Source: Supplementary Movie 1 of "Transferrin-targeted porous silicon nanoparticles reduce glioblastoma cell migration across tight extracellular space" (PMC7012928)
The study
The authors use a microfluidic chip to study how human glioblastoma cells move in open and tightly confined spaces, and whether porous silicon nanoparticles carrying transferrin affect this.

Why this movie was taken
It is part of validating the chip, using untreated U87-mCherry cells without nanoparticles. Red is cytoplasmic mCherry (cell bodies); blue is a live nuclear dye. Low-magnification confocal time-lapse, single panel, covering 8 h. The chip has two wide main channels (500 µm wide, 100 µm high) joined by parallel microchannels 80 µm long and 3 µm × 3 µm in cross-section. From the chip design, the top region is the cell-seeded channel, the middle band holds the microchannels (running vertically), and the bottom region is the initially empty channel. The methods describe serum-free medium on the cell side and 10% serum on the other; the movie legend does not state this. No clock or scale bar is printed, and the frame interval of this file is not stated.

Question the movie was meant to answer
How do untreated cells behave in the open channel and at the microchannels over 8 h?

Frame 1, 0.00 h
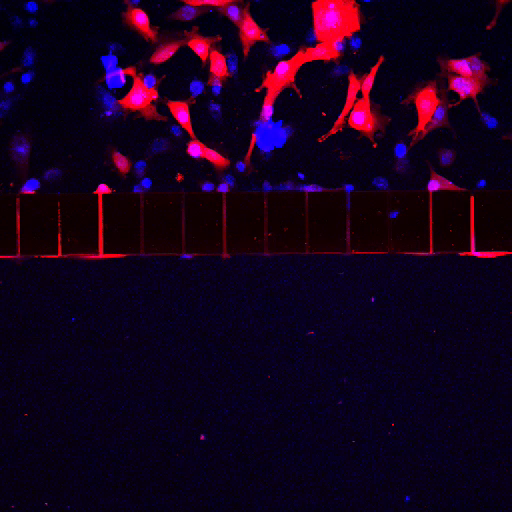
These are human U87 glioblastoma cells, a line derived from a brain tumour that spreads by squeezing through narrow tissue spaces. In the wide channel a cell can crawl by extending actin-driven protrusions, gripping the substrate through integrins and pulling its rear forward with myosin. A 3 µm × 3 µm microchannel adds another demand: cytoplasm can flow in, but the nucleus, the largest and stiffest organelle, must deform to follow. If serum is on the far side as the methods describe, its growth factors and lipids probably bias cells toward the exit. The movie asks how untreated cells handle both settings.

Invasion is already under way. In the seeded channel many cells are spread or spindle-shaped with long processes, as expected of adherent, polarised cells. Many nuclei have little mCherry around them, so expression is uneven, and some of these cells may be dead or dying. At several entrances, nuclei sit at the mouth while mCherry-filled cytoplasm spans the channel below, suggesting that the nucleus lags behind the leading process. At the ninth entrance, nuclear dye extends about 20 µm in from the nucleus at the mouth, so that nucleus is probably starting to squeeze in. In the rightmost channel the cytoplasm has left the entrance, nuclear dye fills about the last 20 µm, and the front spreads along the exit wall, so this nucleus is probably most of the way through. A nucleus already rests on the wall beside the fifth exit. The open floor beyond holds only specks, with no spread cells.

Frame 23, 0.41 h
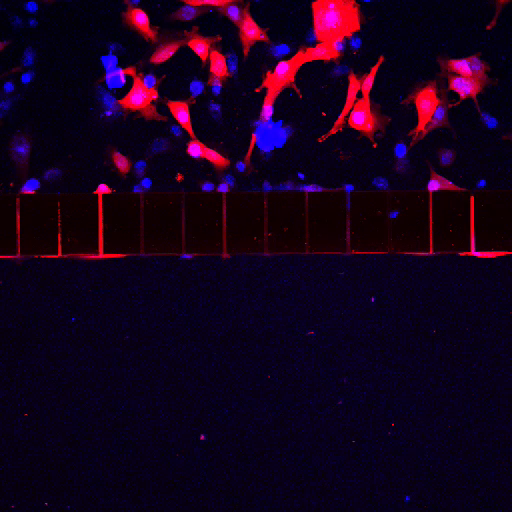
No cell visibly moves or changes shape over this interval. The nuclei stay at the microchannel mouths, the mCherry-filled processes below them keep their length, and the cell at the rightmost exit spreads no further.

Such complete stillness is probably not biological. Adherent glioma cells elsewhere often crawl about 10 to 20 µm per hour and remodel their protrusions within minutes. Using the 80 µm channels as a ruler, 25 minutes of crawling at that pace should show, yet even the fine process tips are unchanged. The file may be holding one time point, so this interval should not be taken as evidence that the nuclei are stalled at the entrances or that the cells are paused. Whether the nuclei can follow the cytoplasm remains open.

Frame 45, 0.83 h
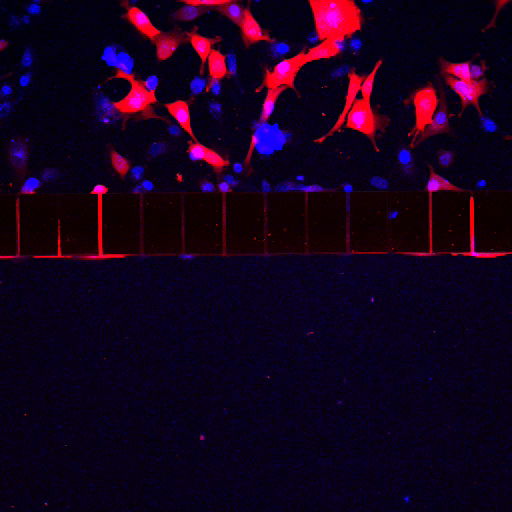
The open-channel cells are remodelling while one invading process clears its microchannel. In the second channel from the edge, the mCherry-filled rear has pulled about 20 µm toward the exit (using the 80 µm channel as a ruler), while its exit-side end stays joined to signal spread along the wall. Myosin contraction and release of rear adhesions probably drive this, but no nucleus is visible in the thread, so it could be a tail being reeled in by a cell at the exit, or a cytoplasmic fragment, rather than a whole cell in transit.

In the seeded channel, one elongated cell has shortened and rounded up against its neighbour, and several others have reshaped their processes. Most nuclei at the mouths stay outside, including that of the strongly mCherry-positive cell whose process already spans its channel. The ninth-channel nucleus keeps its bead at the mouth and its tongue inside, with no clear gain.

These changes arrive in one step, then hold, supporting the earlier suspicion of repeated time points; rates within the interval cannot be read.

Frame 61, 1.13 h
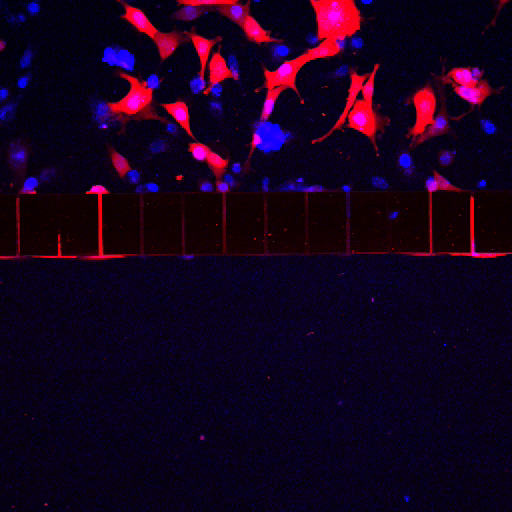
A nucleus is being drawn into a 3 µm microchannel. At the ninth entrance the nuclear bead at the mouth shrinks while the dye inside reaches about 7 µm deeper, so nuclear material is probably passing from the round part into a thin tongue. The weakly mCherry-positive cytoplasm ahead of it already spans the channel, so forces from this leading part could pull the nucleus in.

The process in the second microchannel is still being withdrawn toward the exit, its rear pulling in by roughly another 16 µm. Two steps in a row point to sustained shortening, probably by myosin contraction and rear detachment, rather than one elastic snap. It still shows no nucleus.

At the third entrance, the bright cell's cytoplasm has spread further along the wall while its nucleus stays at the mouth. In the rightmost channel, nuclear signal sits slightly nearer the exit, suggesting a small advance.

In the seeded channel, cells reshape more than they travel: the crescent-shaped cell withdraws its long curved arm, another extends a pointed process, and a pair near the edge compacts. The exit-side floor remains uncolonised. The changes again arrive as a single step.

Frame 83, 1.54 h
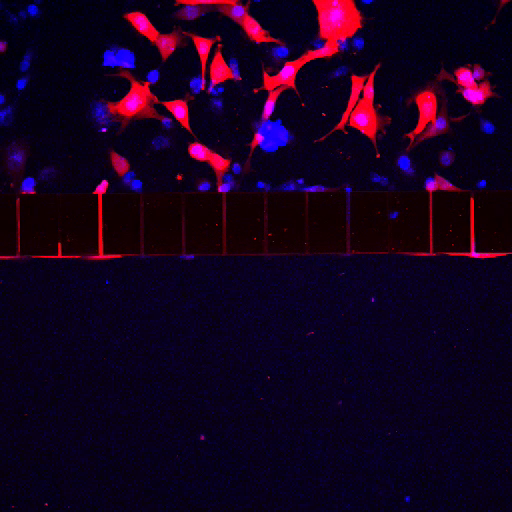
The ninth-channel nucleus keeps moving in: its bead at the mouth is smaller again and the dye inside now reaches almost 40 µm, nearly halfway along the channel. The reciprocal change, less outside and more inside, favours a nucleus being squeezed through over a stray DNA strand.

The withdrawing process in the second microchannel has its rear about 10 µm further in, leaving a stub of about 14 µm joined to the signal along the exit wall. It still shows no nucleus, so a tail or fragment being reeled in remains the better reading.

In the rightmost channel, the rear of the nuclear signal has moved a few micrometres on, but dye still fills roughly the last 12–15 µm while the rest lies on the exit wall. This nucleus is emerging rather than out, and its rear cytoplasm still reaches almost to the entrance.

At the third entrance the cell has reversed its earlier spreading. Its flanks have drawn in from the wall and its body stands as a narrow, tilted knob, nucleus still outside. Contraction could be feeding cytoplasm into the channel or simply releasing adhesions; entry is not shown.

In the seeded channel, the former crescent-shaped cell has become multipolar and the edge pair has compacted further, again reshaping with little travel.

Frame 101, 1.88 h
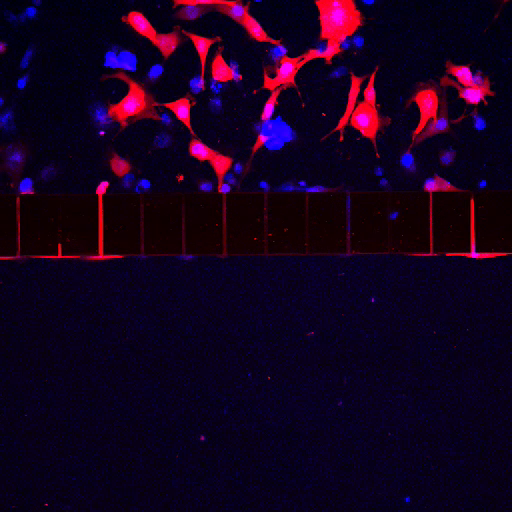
A whole nucleus has now entered a 3 µm × 3 µm microchannel. At the ninth entrance the bead at the mouth is gone and nuclear dye forms a continuous streak about 50 µm long just inside. A plug that long in this cross-section would hold about 450 µm³, the volume of a sphere 9–10 µm wide, so the streak fits one intact but extremely elongated nucleus. In mouse fibroblasts entering channels this narrow, actomyosin pulls the nucleus from the front (PMC12867410); this movie does not show which force acted here.

The withdrawal in the second microchannel has nearly stalled: the stub shortens by only a micrometre or two, against about 10 in the last step. In the rightmost channel the nucleus still straddles the exit and the rear cytoplasm reaches almost to the entrance, so emergence is incomplete. At the third entrance the cell has drawn in its last footing on the wall and is now a narrow neck with a bent head, its nucleus still outside.

In the seeded channel, the compacted group near the edge reverses and sends out spiky protrusions, so its rounding was probably transient contraction. Neighbouring cells trim or redirect processes while their nuclei barely move. The exit-side floor remains uncolonised.

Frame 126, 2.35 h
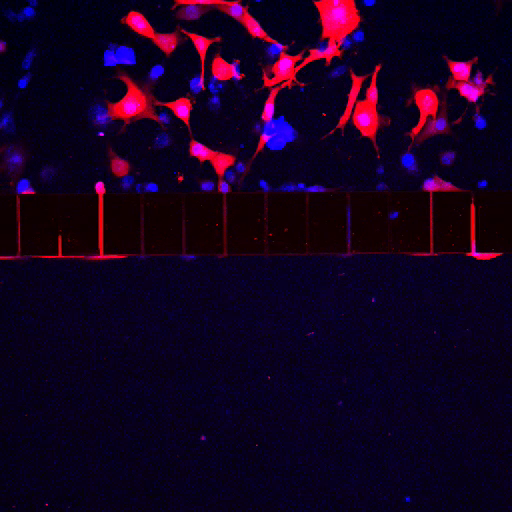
The nucleus inside the ninth microchannel is now travelling through it. Its rear has left the entrance by about 14 µm and its front has advanced by about as much, while its length stays near 50 µm, so it moves as one deformed body rather than stretching further or smearing out.

The cell in the rightmost microchannel is moving from transit to emergence. Its rear cytoplasm has let go near the entrance and advanced roughly 6–8 µm, while at the exit its long arms along the wall have drawn in and a thicker lobe bulges onto the open floor, with nuclear signal still straddling the exit. Probably rear contraction is pushing cytoplasm forward as the front trades wall-hugging arms for a cell body.

In the second microchannel the stub has reversed, lengthening about 10 µm back toward the seeded side. A spent tail would not do this, so it looks like an active protrusion, probably of a cell at the exit wall, able to retract and re-extend.

At the third entrance the bent head has rounded and straightened over the channel, its nucleus still outside. In the seeded channel the multipolar cell trims its upper arm and an edge cell grows two pointed corners, again with little nuclear travel.

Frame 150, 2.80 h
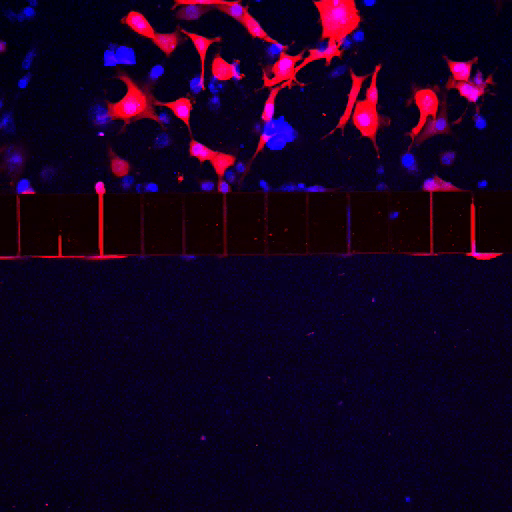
No cell changed visibly over this interval: the cell leaving the rightmost microchannel keeps its nuclear signal at the exit and its bulge on the open floor, the re-extended protrusion in the second microchannel keeps its length, and the rounded head at the third entrance still holds its nucleus outside. The fine processes of the seeded-channel cells are also identical.

Because these same cells reshaped at every recent step, a simultaneous halt down to the process tips is more likely one time point held in the file than a pause in migration. The interval therefore cannot show whether the emerging nucleus is stuck at the exit, or whether the second-channel protrusion is stable or between cycles of extension and retraction.

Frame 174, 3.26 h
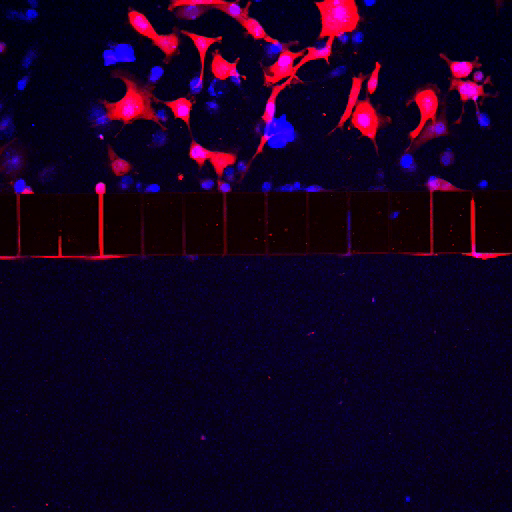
The nucleus in the ninth microchannel has brought its front to the exit. Its rear is about 6 µm further on, its length is still about 50 µm, and the channel behind it holds almost no dye. mCherry is faint along this channel, so the cell is probably a weak expresser and its cytoplasmic front cannot be followed well.

The cell emerging from the rightmost microchannel is pulling both ways rather than simply pushing out. Its lobe on the open floor has flattened, its arms again reach along the exit wall, and its rear has re-extended about 7 µm toward the entrance. The rear advance at 2.35 h was therefore reversible, not final tail release. Nuclear signal has shifted from the last stretch of the channel onto the exit wall, so the nucleus is probably edging out while both ends stay dynamic.

The second-channel protrusion holds its length, and the third-entrance nucleus remains outside. In the seeded channel, the small cell above the bright one pulls its lower end away, opening a gap, and the compacted edge group loosens with little net travel.

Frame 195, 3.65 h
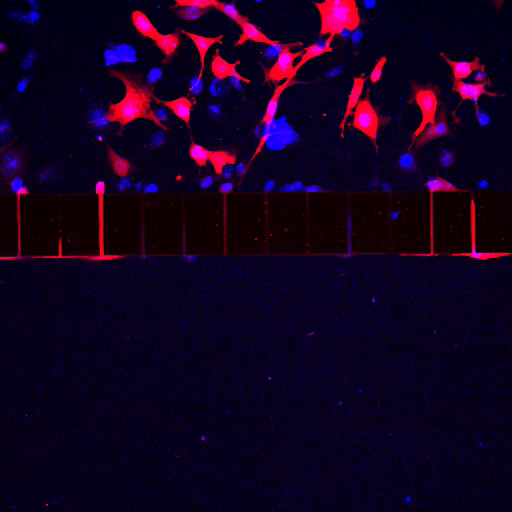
The cells at the exits are now exploring the far wall rather than crossing the open floor. Cytoplasm from the second channel in from the right has extended about 10–15 µm along the wall, and the rightmost cell's nearer arm lengthens similarly toward it. This probably reflects actin-driven protrusion guided by the wall edge. The rightmost rear barely changes and nuclear signal remains at the exit, so passage is still incomplete.

The ninth-channel nucleus is slowing: its rear advances only about 4 µm, although its front is already at the exit. A nucleus should relax more easily once its front is free, so the slowdown suggests that the pull on it is weak, or that little of it has yet cleared the exit. The third-entrance nucleus remains outside, and the second-channel protrusion holds its length.

In the seeded channel, one cell withdraws a process that reached toward a microchannel mouth, showing that probing need not lead to entry. The slender cell pulls in and swings its tail back toward its bright neighbour, while others grow new processes. These changes again arrive as one step.

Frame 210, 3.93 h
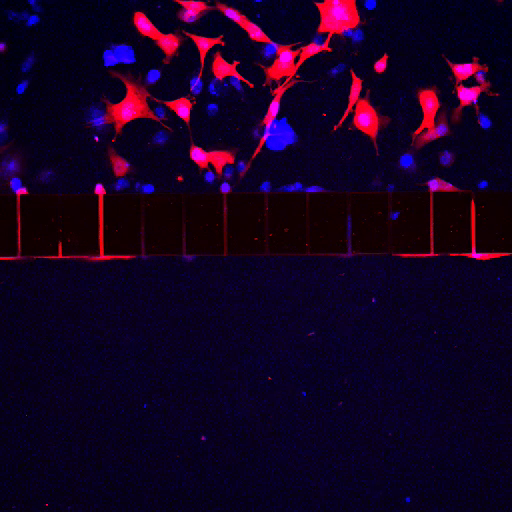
The cells spanning the microchannels keep advancing their far ends while their nuclei lag. At the third entrance the exposed head shrinks to a small cone as its exit-side arm lengthens about 15 µm along the wall. This pairing supports cytoplasm being fed inward, favouring that reading over simple de-adhesion, though the nucleus still appears to be at the mouth. The cell second from the right likewise extends both exit arms, nearly meeting its neighbour's, while its nucleus stays outside.

The second-channel protrusion shortens about 4 µm, so its hold was a pause between cycles of extension and retraction. The ninth-channel nucleus barely moves: its front is at the exit but most of its length stays inside, so entering took less time than leaving is taking. The rightmost cell's rear and nucleus stay put. A faint nucleus shifts to line up with a mouth, possibly beginning entry.

In the seeded channel, the slender cell swings away from its bright neighbour again, the small cell above it contracts, and the broad multipolar cell sprouts fine spikes. The exit-side floor remains uncolonised.

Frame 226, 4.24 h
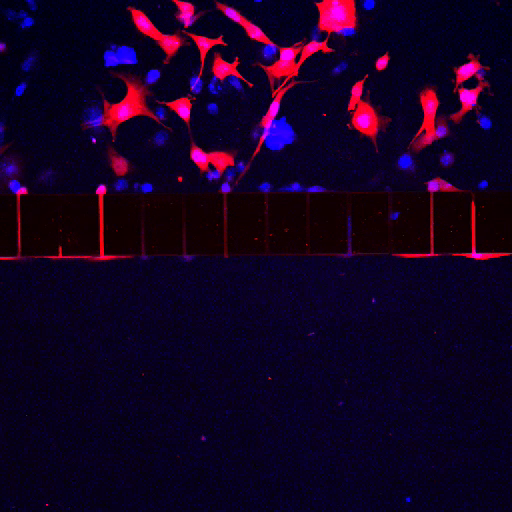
The strongest event this interval is tail retraction in the open channel. The slender cell beside its bright neighbour pulls in its long trailing process, roughly halving its length to about 45 µm and bunching against that neighbour. Rear adhesions probably gave way under myosin tension. The nucleus moves little compared with the tail, so this is mostly contraction rather than migration. Near the edge, the upper cell of the pair loses its side arm and compacts, while a cell in the upper group stretches a tapered end outward, so neighbours are not acting in unison.

At the microchannels, the second-channel protrusion loses about another 5 µm, continuing its retraction phase. The third-entrance head stays outside and looks slightly rounder; its shrinkage has paused, so inward feeding is not continuous. The rightmost cell and the long nuclear streak show no convincing advance, and the faint nucleus lined up with a mouth has not entered. The exit-side floor remains uncolonised.

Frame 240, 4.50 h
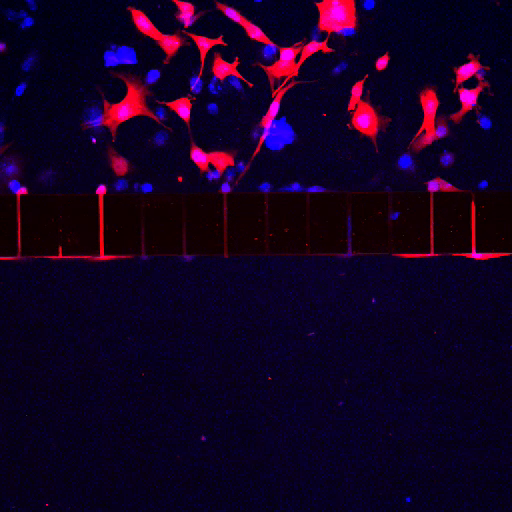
No cell changed visibly over this interval. The slender cell that had just pulled in its tail stays bunched against its bright neighbour, and the second-channel protrusion keeps its short length. At the third entrance the rounded head stays outside its channel. The rightmost cell keeps its nuclear signal at the exit and its rear near the entrance, and the long nuclear streak does not advance.

Cells that had been reshaping out of step with one another would not be expected to stop together, down to their finest spikes, so this is most likely one time point held in the file. It therefore cannot show whether the slender cell's contraction has finished or will be followed by new spreading. Nor can it show whether the second-channel retraction has ended, or whether the nuclei at the mouths and exit are mechanically stuck. The exit-side floor still has no spread cells, and its small specks stay in place, as expected of debris.

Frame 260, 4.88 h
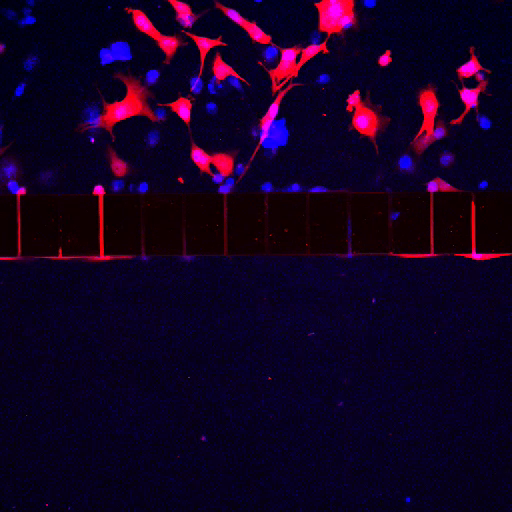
The slender cell keeps contracting: it has collapsed from about 45 to 30 µm into a lumpy mass against its bright neighbour, so its tail retraction has not led to spreading. The small cell above also becomes compact and knobbly. High cortical tension with membrane blebbing could produce these outlines, as could early death. Both cells retain mCherry, and nuclear fragmentation cannot be resolved, so their fate is open.

Contraction is local. In the edge pair, the upper cell sends out a pointed process about 20 µm long and the lower cell lengthens its tail, while near the sixth entrance one cell rounds and pulls away from its partner. Weakly expressing nuclei crowd closer to that mouth, without entering.

At the microchannels, the third-entrance head stays outside, the rightmost nucleus stays at the exit and the ninth-channel nucleus shows no convincing advance. The exit arm of the cell second from the right now reaches the neighbouring exit, and its tip dips a few micrometres into it, a protrusion probing rather than a cell crossing. In the fourth channel, faint mCherry has drawn back into the last 30 µm or so while nuclear dye strengthens at the exit, suggesting that a weakly expressing cell is emerging there. The second-channel stub changes little. The exit-side floor remains uncolonised.

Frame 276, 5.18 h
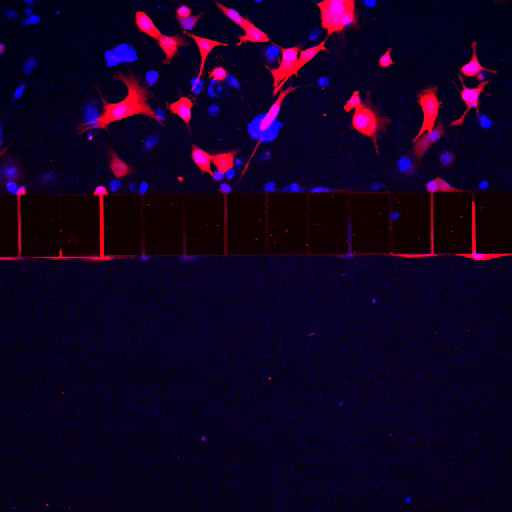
One cell that looked as if it might be dying is reshaping instead: the small cell above the bright pair has regrown tapered spikes. The slender cell against its bright neighbour is still lobed but has a pointed tip and keeps its mCherry. This favours reversible contraction or blebbing over death, at least for the small cell. Meanwhile, a spread cell among the weakly expressing nuclei has pulled in its tail and become a small sphere, leaving faint mCherry specks nearby. Lost adhesion with cortical contraction probably drives this; mitotic rounding or early death could look similar.

At the third microchannel, the exit-side arm draws back roughly 25 µm while the head outside the entrance broadens. This reverses the earlier pairing, so cytoplasm probably shifts both ways along the channel while the nucleus stays outside.

At the fourth exit, nuclear dye gathers into a compact spot as the faint mCherry behind it shrinks to the last 20 µm or less of the channel, so a dim nucleus is probably coming out with its tail following. At the sixth entrance the crowded nuclei separate, leaving one at the mouth, and the rounded cell above respreads toward its partner. The rightmost cell and the ninth-channel nucleus do not convincingly advance, and the exit-side floor remains uncolonised.

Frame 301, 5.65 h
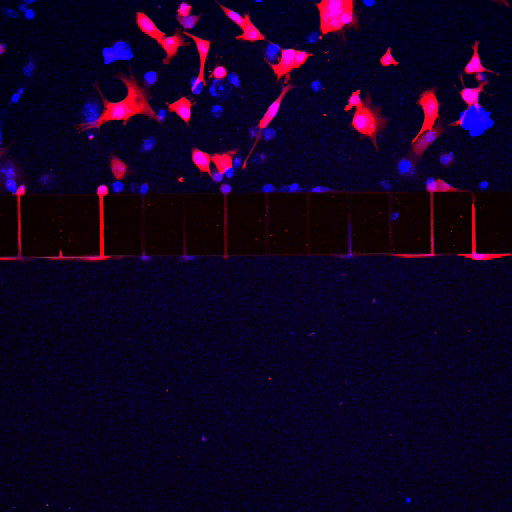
Contraction and release still dominate in the open channel. In the upper group, a cell pulls in its long tapered arm by roughly 25 µm and the group's trailing tips shorten, leaving mCherry specks where the arm had been. These are probably membrane torn off as adhesions gave way. The spindle cell below shortens its tail by about 15 µm, a weakly expressing cell near the entrances becomes oval, and another cell loses its side arm. The newly rounded cell stays a single sphere, so mitosis and early death both remain possible.

The large nuclear-dye mass over the spindle cell is gone, exposing separate nuclei, and a similar mass now lies beside the edge pair. A loose clump of dead or detached cells drifting in the medium is likelier than crawling.

At the third entrance, the head stays outside and its exit-side arm remains withdrawn, while nuclear dye becomes distinct on the exit wall beside it, probably from another cell already across. The spot at the fourth exit brightens further, now comparable to the nucleus resting at the fifth exit, which supports a nucleus having come through. The rightmost rear and the ninth-channel nucleus barely change, and the exit-side floor remains uncolonised.

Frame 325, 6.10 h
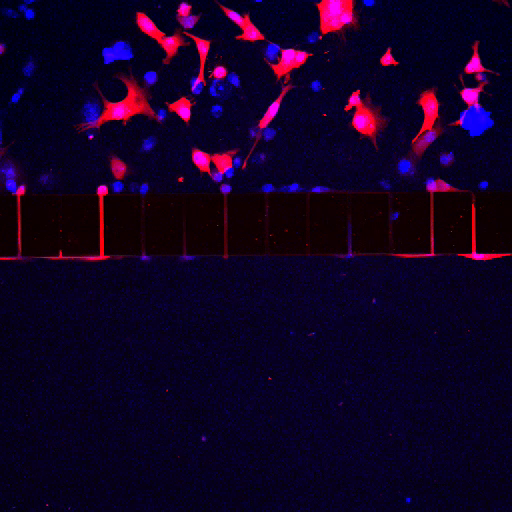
No cell changed visibly over this interval. The newly rounded cell among the weakly expressing nuclei remains a single sphere, the third-entrance head stays outside with its exit-side arm at the same length, and the rightmost cell keeps its nuclear signal at the exit and its rear near the entrance. The long nuclear streak also holds its place.

Even the large nuclear-dye mass beside the edge pair, suspected of drifting, and the mCherry specks left by the retracted arm are exactly where they were. Living cells and loose material would not be expected to stop together, so this is most likely another held time point. It therefore adds no time to the rounded cell's history, which would help separate mitosis, usually resolved within an hour or two in cultured cells, from detachment or death. Nor does it test whether the mass is floating or whether the nuclei are stuck at the mouths.

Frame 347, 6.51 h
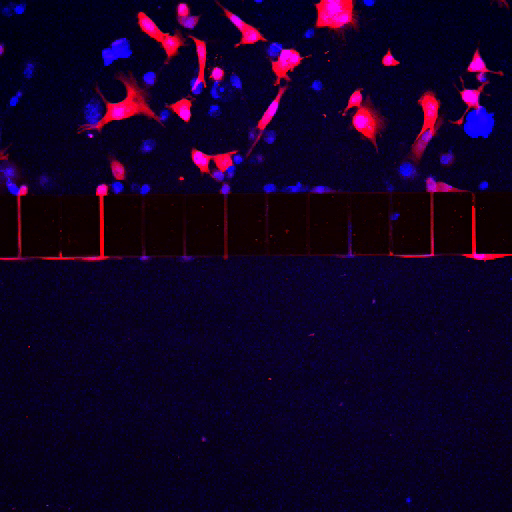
The cell second from the right is again probing a neighbouring microchannel from the far side. Its exit arm already reached along the wall and had touched this exit at 4.88 h; its mCherry-filled tip has once more turned a few micrometres up into it. Nothing but cytoplasm is seen in the tip, so this is a protrusion exploring, not a cell crossing. This resembles the second-channel stub, supporting the view that exit-side processes re-enter channels; wall contact may be steering them more strongly than any serum gradient.

The rightmost rear advances only about 3 µm, its nucleus stays at the exit, and the ninth-channel nucleus and third-entrance head show no clear progress.

In the seeded channel, an upper-group cell withdraws its side arms into a lumpy body, the spindle cell's tail shortens about 15 µm, and the slender cell against its bright neighbour loses its lobes to become smooth and tapered, again favouring reversible contraction. The rounded cell remains a single, slightly smaller sphere, so division is not shown. The nuclear-dye mass barely shifts, suggesting it has lodged beside the edge pair.

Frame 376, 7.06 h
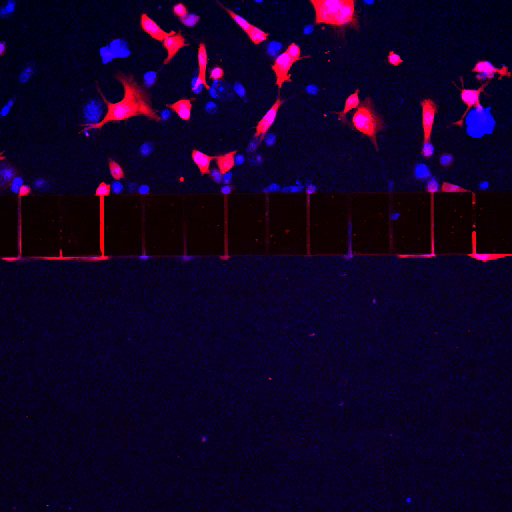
The cell in the rightmost microchannel is finally releasing its tail. Its continuous rear has retracted about 30 µm toward the exit, leaving mCherry beads behind, while the nucleus stays at the exit. A small early break followed by a larger late step suggests myosin tension thinned and snapped the tail, probably shedding membrane fragments. This exceeds the earlier reversible shifts, though re-extension remains possible.

The neighbouring cell withdraws its tip from the adjacent exit and shortens its wall arm, so that probing was transient. In the eighth channel, mCherry strengthens along the full length, a nucleus gathers at the mouth, and nuclear dye reaches about 10 µm inside, so a second nucleus is probably starting to squeeze in behind its cytoplasm. The sixth channel's process gains a small foot on the exit wall, and a faint patch of nuclear dye that had sat in its upper half shifts into its last third; it is too weak to call a whole nucleus.

In the seeded channel, the long cell above the rightmost entrances narrows and its lower part collapses around a rounded nucleus; two overlapping cells may have separated. The small cell above the bright pair draws in its arms and rounds, while the slender one stays smooth and tapered. The exit-side floor remains uncolonised.

